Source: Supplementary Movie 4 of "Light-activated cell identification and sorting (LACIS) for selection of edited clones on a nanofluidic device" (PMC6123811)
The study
Primary human T cells were electroporated with Cas9 ribonucleoproteins targeting CXCR4 plus a short DNA repair template. Single cells were placed in NanoPens (0.5 nL chambers opening onto a main fluidic channel) of an OptoSelect chip and cultured for about 3 days. Colonies chosen as editing candidates go through a two-step "split export": part for further culture, then the remainder for sequencing.

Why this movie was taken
It documents the sequencing step on one colony. Single-panel time-lapse, apparently brightfield, no fluorescent marker. White bars are projected light; with voltage applied, they generate a dielectrophoretic force that repels cells. Stated settings for this step: export buffer, 36 °C, bar speed 5 µm/s, bar width 10 µm. Frame interval and scale are not stated.

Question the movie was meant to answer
How do the cells of a colony in a NanoPen respond to the light bars, and where are they at the end?

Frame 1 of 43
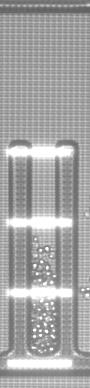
A clonal colony of primary human T cells occupies about the inner three-fifths of its NanoPen, while the outer part, the mouth and the main channel beyond hold no visible cells. Several dozen small, round, refractile cells lie there, loosely packed rather than in one tight clump, as expected for non-adherent lymphocytes. By the paper's own description this is the second half of the colony, the part kept back after a first export for culture. If it descends from one founder over about three days, it reflects several rounds of division. Size varies, and some of the smallest particles may be dead cells or fragments. Brightfield cannot show whether CXCR4 was edited; sequencing must settle that.

The pen normally keeps a colony isolated because flow sweeps the channel but hardly enters the chamber, where exchange is mostly by diffusion. Light locally switches on a non-uniform electric field in the chip surface. Cells less polarizable than the surrounding buffer are repelled from it (negative dielectrophoresis, PMC13305033), so a moving bar should push them without contact. The experiment asks whether such bars can carry this colony out.

Four bars now span the pen, one beyond its closed end, one across the colony, one just ahead of it and one near the mouth. Cells sit on both sides of the bar crossing the colony, so no clearing is evident yet. A neighbouring pen outside the bars holds a few cells, a useful unpushed comparison.

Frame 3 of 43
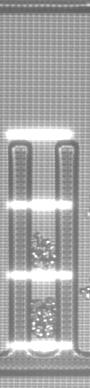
The colony is now being split into two groups and squeezed toward the pen mouth, as each advancing bar sweeps up only the cells just ahead of it. The bars have all moved toward the channel, and the last has entered the blind end and lifted the deepest cells off the base. In both groups the rear edge has advanced while the front edge has barely moved, so the cells are packing closer together rather than travelling as a block.

Behind the middle bar a cell-free gap has opened. The cells there did not follow it, which fits a short-range repulsion and argues against bulk flow or active T-cell migration. The untouched cells in the neighbouring pen stayed put, supporting this. Many cells now look blurred or overlapping, probably because crowding stacks them and the field pushes some out of focus; lysis is not evident. No cell has left the pen.

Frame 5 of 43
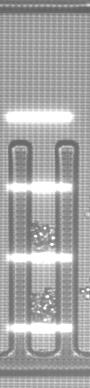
Both groups of T cells are now being carried toward the pen mouth, not just squeezed. Their front edges have begun to advance, though by only about half to two-thirds as much as the bars, so the cells are still packing more tightly. Each bar probably repels only the nearest cells, which push on those ahead through contact and displaced fluid. The refractile cells change their arrangement from frame to frame, so the colony behaves like a loose, deformable crowd, as expected of weakly adhering lymphocytes, rather than a cohesive clump.

The last bar has cleared the blind end, with no visible cells left behind it. Even the trailing cells stay just ahead of their bar, so repulsion is keeping pace with the sweep and nothing appears stuck to the floor or walls. The gap behind the middle bar has widened because the deeper group's front lags that bar. Cells in the neighbouring pen remain in place, and none has yet left this pen.

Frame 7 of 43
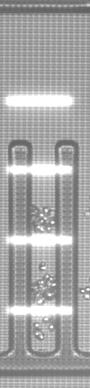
Some T cells are now escaping the sweep. One cell, or a tight pair, has slipped behind the middle bar, and about five or six lie behind the last bar, where the pen was empty before, so repulsion no longer keeps pace with the whole colony. Once past, these cells stop advancing and even shift slightly toward the blind end, probably because a bar repels on both sides.

The leading group's front now advances about as fast as its bar, and the trailing group's front nearly so, which suggests the cells have packed close to their limit. The rearmost cells are probably caught between the bar and the crowd's resistance. Some may ride up over others to where the field is weaker, then pass above the bar. Weaker repulsion of smaller or dying cells could also contribute, but the escapees look round and intact. The cell behind the middle bar can still be collected by the trailing group; those behind the last bar have no bar following them. The neighbouring cells remain still, and none has left this pen.

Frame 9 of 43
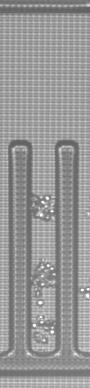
The T cells have lost their drive partway to the mouth: the bars are gone, ending this sweep before any cell left the pen. The colony now lies in three groups: a compact leading one, a middle one, and a deep remnant near the blind end. Both forward groups moved a little further before or as the light went off, and they have neither sprung back nor dispersed. Force is probably needed for movement but not for holding position, since viscous drag stops cells almost at once and the pen has little flow.

Before the bars vanished, more cells slipped behind the last one, enlarging the remnant to perhaps ten. The middle group has caught up with the stray ahead of it, as anticipated. Its loose tail, including one bright cell, now lies about where the last bar was, which fits cells passing over or through it, though glare could have hidden them. Refractile outlines persist, so nothing suggests lysis. Another sweep would be needed to move the remnant.

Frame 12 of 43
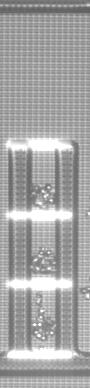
The T cells are being driven toward the pen mouth again, now as three groups, because a second set of bars has switched on with one behind each group, including the deep remnant. They first stayed nearly still in the dark, supporting the idea that they hold position without force. Once the bars moved, the two forward groups advanced at both front and rear by about as much as their bars. Having kept their packing from the first sweep, they probably pass the push forward by contact with little further compression.

The middle group's loose tail has been cut off. One or two tail cells beneath the newly lit bar now lie behind it, and the bright cell has moved toward the blind end, joining the remnant. This is clearer evidence of repulsion on both sides of a bar. The remnant's deepest cells have edged mouthward as the last bar nears them, so that group is being squeezed from both ends. Cells in the neighbouring pen remain in place, and none has left this one.

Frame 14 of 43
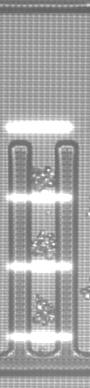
The T-cell remnant is now being recompressed, while the two forward groups ride steadily toward the mouth. Both forward groups advance by about the same distance as the bars behind them, keeping their overall packing although individual cells shuffle. The remnant's rear moves up ahead of its bar, but its front stays put, so its loose column shortens into a denser cluster. This repeats the first sweep: the force probably reaches only the rearmost cells until crowding passes the push forward. The cells are thus recoverable, which argues against adhesion as the reason they escaped.

A few faint specks at the blind end stayed in place as the last bar passed over them, and another faint particle lies behind the leading bar. They may be debris or small dying cells, since dielectrophoretic force falls steeply with particle size, but they are too indistinct to identify. The foremost bar has entered the channel without visible cells; the leading group remains inside the pen, and the neighbouring cells are still unmoved.

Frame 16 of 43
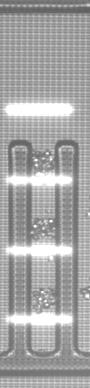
The leading T-cell group has been pushed to the threshold of the pen mouth, with its front just inside the wall tips and no cell yet out. Both forward groups advance almost as far as their bars, and the small shortfall suggests a little further packing. Some of the leading group's rearmost cells are lit by the bar's front edge, so they are probably squeezed between the field and the crowd ahead.

Behind the middle bar, a bright round cell has just appeared where the pen was empty, most likely one that slipped through from the middle group. The remnant's bar should be able to collect it, as happened to an earlier stray. The remnant's front has begun to advance, though only about a third as far as its bar, so crowding is starting to transmit the push.

The faint particle ahead of the middle group has not moved, nor have the neighbouring cells, which again argues against bulk flow carrying the colony.

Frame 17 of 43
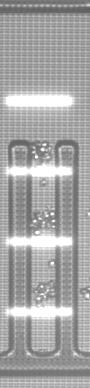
The leading T-cell group has reached the outer edge of the pen mouth, carried about as far as its bar moved, but no cell is clearly free in the channel. Its cells have rearranged into a rounder cluster, as a weakly adhering crowd would when pushed.

The squeeze at its rear has let one round cell through: it now lies just behind the leading bar, where the bar itself was a frame ago. It was probably one of the rear cells lit by the bar's edge. The middle group is following and could collect it.

The earlier stray behind the middle bar has shifted toward the blind end while that bar moved away, again fitting repulsion on both sides. The remnant's front now advances nearly as far as its bar, up from about a third, so crowding there is probably passing on most of the push. The two should soon meet. The neighbouring cells have not moved.

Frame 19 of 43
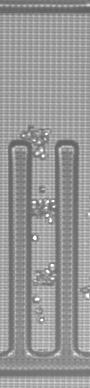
The leading T cells have become the first to leave the pen, most of them now just beyond the wall tips in the channel, with about three trailing cells still in the mouth. Freed from the side walls, the cluster has spread sideways around one wall tip, as a loose crowd would when pushed from behind. The bars are off again, but the cells have not been swept away, so any channel flow here is probably weak or stopped.

The remnant has caught up with the stray ahead of it, as anticipated. The middle group has nearly reached its own stray, which was nudged toward the blind end as the leading bar moved away.

The sweep leaked again: a bright cell probably slipped from the middle group's rear and now lies about where the middle bar was, and about three cells or particles trail the remnant. One was already behind the last bar before lights-off; glare may have hidden the others. The neighbouring cells are unmoved.

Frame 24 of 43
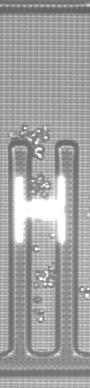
The middle T-cell group alone is now being driven toward the mouth, because a single bar has lit behind it, later widened and joined by strips along both side walls. It stayed nearly still until the light returned, then advanced at front and rear, merging with the stray ahead. With the side strips on, cells have left at least one wall and the group is narrower, so these strips probably repel cells inward, out of the corners where they could slip past.

One bright cell still leaked behind the bar before the strips appeared. It and the earlier stray then shifted toward the blind end, again fitting two-sided repulsion.

The unlit groups act as internal controls: the remnant and its trailing cells loosen or change focus but hardly travel. The exported cluster straddles the mouth, its outer cells creeping sideways over one wall tip, perhaps through slight channel flow or relaxation of crowding; active crawling cannot be excluded.

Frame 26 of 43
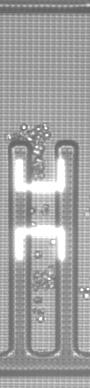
The colony is now being partitioned. The middle T-cell group is driven out toward the mouth, while the stragglers behind it are pushed back toward the blind end. The broad bar noted earlier was probably two overlapping cup-shaped traps, since they have now separated and are moving in opposite directions. The middle group keeps pace with its bar, narrows into a column between the side strips and closes on the cells trailing from the exported cluster. Its outlines blur, probably from stacking or lifting as it packs.

Ahead of the retreating bar, the two strays shift toward the blind end, so the same force works in either direction. The remnant has hardly moved, although its outlines have softened.

About three or four cells or particles now lie uncovered between the bars, probably hidden beneath the light before, and neither bar is driving them out. The inward trap does not show that this is the culturing step: the companion movie of that step runs the same succession of sweeps, single bar and parting traps, so returning cells inward belongs to both exports and probably keeps stragglers away from the mouth.

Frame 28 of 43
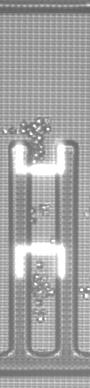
The middle T-cell group has joined the exported cluster, and its push now reaches cells already in the channel. The column's rear keeps pace with its bar, while the cluster's outer front stays still at first, then advances only a little. This fits force passing through a crowd that takes up slack before it moves. As the side strips reach the wall tips, the cells draped over one tip lift off it and spread outward and sideways. Repulsion from that strip probably helps, though crowding or slight channel flow could contribute. Rounder, more distinct outlines in the column suggest its cells have loosened or returned to focus, with no sign of lysis.

Toward the blind end, one stray is driven inward and the remnant's front begins to compress, but its deepest cells stay put. The other stray, beside the wall, no longer retreats as noted before: the bar passed over it, leaving it on the mouth side. It may be held at the wall or weakly repelled. Most other cells or particles between the bars stay in place, beyond effective reach of either one.

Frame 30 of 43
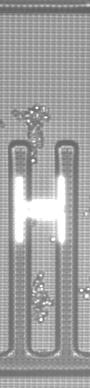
The exported T cells are now pushed further into the channel, while the cells deeper in the pen are gathered into one column. The cluster's front advances nearly as far as its bar, whereas before it only inched forward, so the crowd has probably taken up its slack and transmits the push. Strips extending beyond the wall tips confine the column briefly before that trap switches off. Several cells still occupy the mouth, and one bright round cell trails the column about where the bar had been, probably another cell that slipped in. A few outlying cells drift sideways along the channel more than the main cluster does, which fits weak flow or residual repulsion.

Toward the blind end, the inward trap has driven the remaining stray into the remnant and the remnant onto its own trailing cells, so they now form one continuous group. Only the deepest cell stays put. The stray beside the wall edged mouthward as the bar withdrew, so it is not firmly stuck.

Two traps, back to back, have lit again at the same mid-pen position as the first pair. The pass is simply being repeated, and the stragglers that had barely moved there now lie under the light because of where it starts. Which way they will go is not yet visible.

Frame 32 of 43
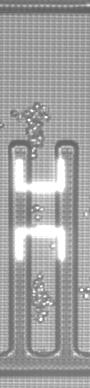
About four stragglers have escaped sorting again: the two traps separated in opposite directions and left them in the gap between. Neither trap has caught them, probably because they lay between the two bars as these parted, where each bar repels them away from its own side, so the opposing pushes hold them mid-pen. They look faint and few as the gap first opens, then round and refractile, which suggests intact cells emerging from under the light and settling back into focus.

The stray beside the wall is now driven toward the blind end ahead of the inward trap, so it is mobile and responsive. It moves less than half as far as the bar, probably because the bar is still closing in, perhaps with some wall drag. The remnant beyond it has hardly moved.

At the mouth, the exported column's trailing cells shift slightly channelward as the outward trap nears, but some remain inside the wall tips. Its outlines are more distinct, suggesting looser packing since the previous trap switched off.

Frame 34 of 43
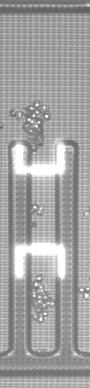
The wall-side stray has been overtaken again. It slowed to a crawl as the inward bar closed on it, sat at the bar's leading edge, and is now hidden in the glare, perhaps at the trailing edge. It responds to the bar, but repulsion does not keep it ahead, and the side strip lit over the adjoining wall has not shifted it off that wall either. Field strength may drop beside the wall, or the cell may drag there or differ electrically.

The exported column's tail creeps channelward by less than half the bar's advance while the outer front barely moves, so the column shortens. Its rear cells have turned dark and blurred, probably from stacking or lifting as they pack; one or two are still inside the mouth.

The uncaught stragglers stay mid-pen, slightly more clustered. A faint, dark particle uncovered behind the inward bar stays put; it may be debris or an out-of-focus cell. The remnant has barely responded, its front only just reached by the trap's side strips.

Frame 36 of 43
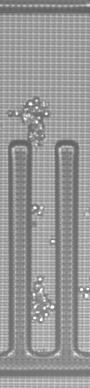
The T-cell colony is now divided between channel and pen, and the drive has switched off again. Before it did, the outward trap pushed the exported column's tail about two-thirds as far as its bar moved, more efficiently than before, while the outer front only inched forward. Almost all of the column has cleared the wall tips, with one or two cells at the threshold. Its dark, blurred rear cells became bright and round again, which favours stacking or lifting over damage. The column has not sprung back toward the pen, as expected where viscous drag dominates, but with only this one dark frame it is too early to say whether it drifts.

The wall-side stray has emerged on the mouth side of the inward bar, confirming that the bar passed over it. It then edged slightly mouthward as the bar withdrew, so it is mobile but poorly captured beside the wall. The mid-pen stragglers stay put, and the remnant only rearranges slightly. The bar reached the same depth as on its first pass, but that pass had already pushed the remnant's front back, so little was left within reach.

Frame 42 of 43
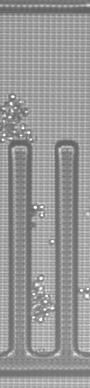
The exported T cells are now carried sideways along the channel, while those still in the pen stay where the light left them. No bar is visible, so channel flow is the likeliest cause. The column hardly moves at first while its tail spreads slowly over one wall tip. The outer cells then start to slide, jump by about two-thirds of a pen width between two consecutive frames, and stop again, as a brief flow pulse would do, though a gap in recording could exaggerate the jump. Outer cells travel much further than those beside the wall tip, as expected where flow slows near a wall.

The cluster loosens as it moves, its outermost cells leave the view, and the mouth clears. Much of it still shifts as one body, so some cohesion between cells, or simply a shared flow, holds its arrangement.

The remnant, the three or four mid-pen stragglers and the wall-side stray barely change, showing how the pen shields cells from channel flow. By area, roughly half of the visible colony is still inside. In the companion movie of the culturing step, the exported cells likewise slide along the channel after the last trap goes dark, so this fits a routine stage of export rather than an accident of this pen.

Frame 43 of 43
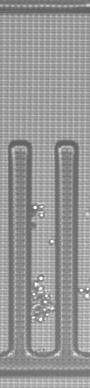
The exported T cells are now gone from the visible channel, almost certainly flushed out by a stronger or longer flow pulse than the earlier one. The whole cluster disappears between consecutive frames with no bar lit. Even the slow-moving cells beside the wall tip are cleared, so none had adhered firmly. The frames show neither the cells' path nor their destination, so recovery and viability cannot be judged.

Inside the pen, the remnant, the three or four mid-pen stragglers and the wall-side stray keep their positions, as do the neighbouring cells. This is the clearest evidence here that channel flow hardly enters the chamber: light moves cells to the mouth, and flow then removes only those outside.

The colony therefore ends divided, with the forward groups exported and roughly half of its visible area, mostly round and refractile, retained. Retention does not mark this as the culturing step, since that step's movie uses the same light sequence and also ends with a flushed channel and cells left behind. For an export meant to send the colony's second half to sequencing, the likelier reading is that it was only partly complete within this recording.

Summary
The system moves a presumed T-cell clone, described as the half left after a first export, with light-patterned dielectrophoresis. Bars repel nearby cells, crowding passes the push forward, and channel flow removes only cells outside the pen. Times are frame numbers because the interval is unstated.

At frame 1, several dozen round, refractile cells fill about the inner three-fifths of the pen. The first sweep (frames 1–8) packs them into two groups, but some slip behind the bars. By frame 9 the light is off and three groups hold position. A second sweep drives all three mouthward (frames 11–18), and by frame 19 most of the leading group is outside. A single bar (frames 22–23), then a pair of traps parting in opposite directions (frames 24–29), drives the middle group out and pushes cells behind it inward. The same pass repeats in frames 30–35. The light is off from frame 36. The exported cluster slides along the channel, mostly between frames 40 and 41, and is gone at frame 43. The remnant, three or four mid-pen stragglers and one wall-side cell remain, while neighbouring cells stay put.

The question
Cells move away from advancing bars, first packing together and then travelling as loose groups. Repulsion also works backward, and capture is leaky. Cells hold position in the dark until flow moves those outside the pen. At the end, the forward groups have left the view, while roughly half of the colony's visible area stays inside.

The movie answers the response clearly (frames 1–18 and 22–35) and the end position partly. Frames 36–43 show who leaves and who stays, but not where exported cells go or whether they survive. The culturing-step movie runs the same light sequence and also ends with cells retained, so retention does not identify the step; as a sequencing export, this one looks incomplete within the recording. Editing cannot be judged.

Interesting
1. Some round, intact-looking cells repeatedly slip past bars (frames 6–9, 16–19, 23). Crowding may lift them into weaker field, or they may differ in size, membrane capacitance or viability; in low-ionic media, live and dead cells can even respond in opposite directions (PMC13305033). The leak is clear, its cause uncertain. Viability dye, side-view imaging and single-cell electrorotation could separate these explanations.

2. The wall-side cell moves but is overtaken twice (frames 26–28 and 33–35), and the side strips never push it off the wall. Weak field at the wall seems likelier than firm adhesion, though transient integrin-mediated drag is possible; confidence is low. Beads placed at the same wall, and integrin blockade or EDTA, would test this.

3. The colony deforms and divides readily, and flow clears even cells beside the wall tip, although much of the exported cluster shifts as one body. In other work, activated mouse CD8+ T cells aggregate through LFA-1 and ICAM-1 (PMC6143661), so bonds here may be weak, perhaps because of the export buffer or waning activation. Loose cohesion is fairly clear, its cause a guess. Repeating export with controlled divalent cations, LFA-1 blockade and activation-marker staining would help.

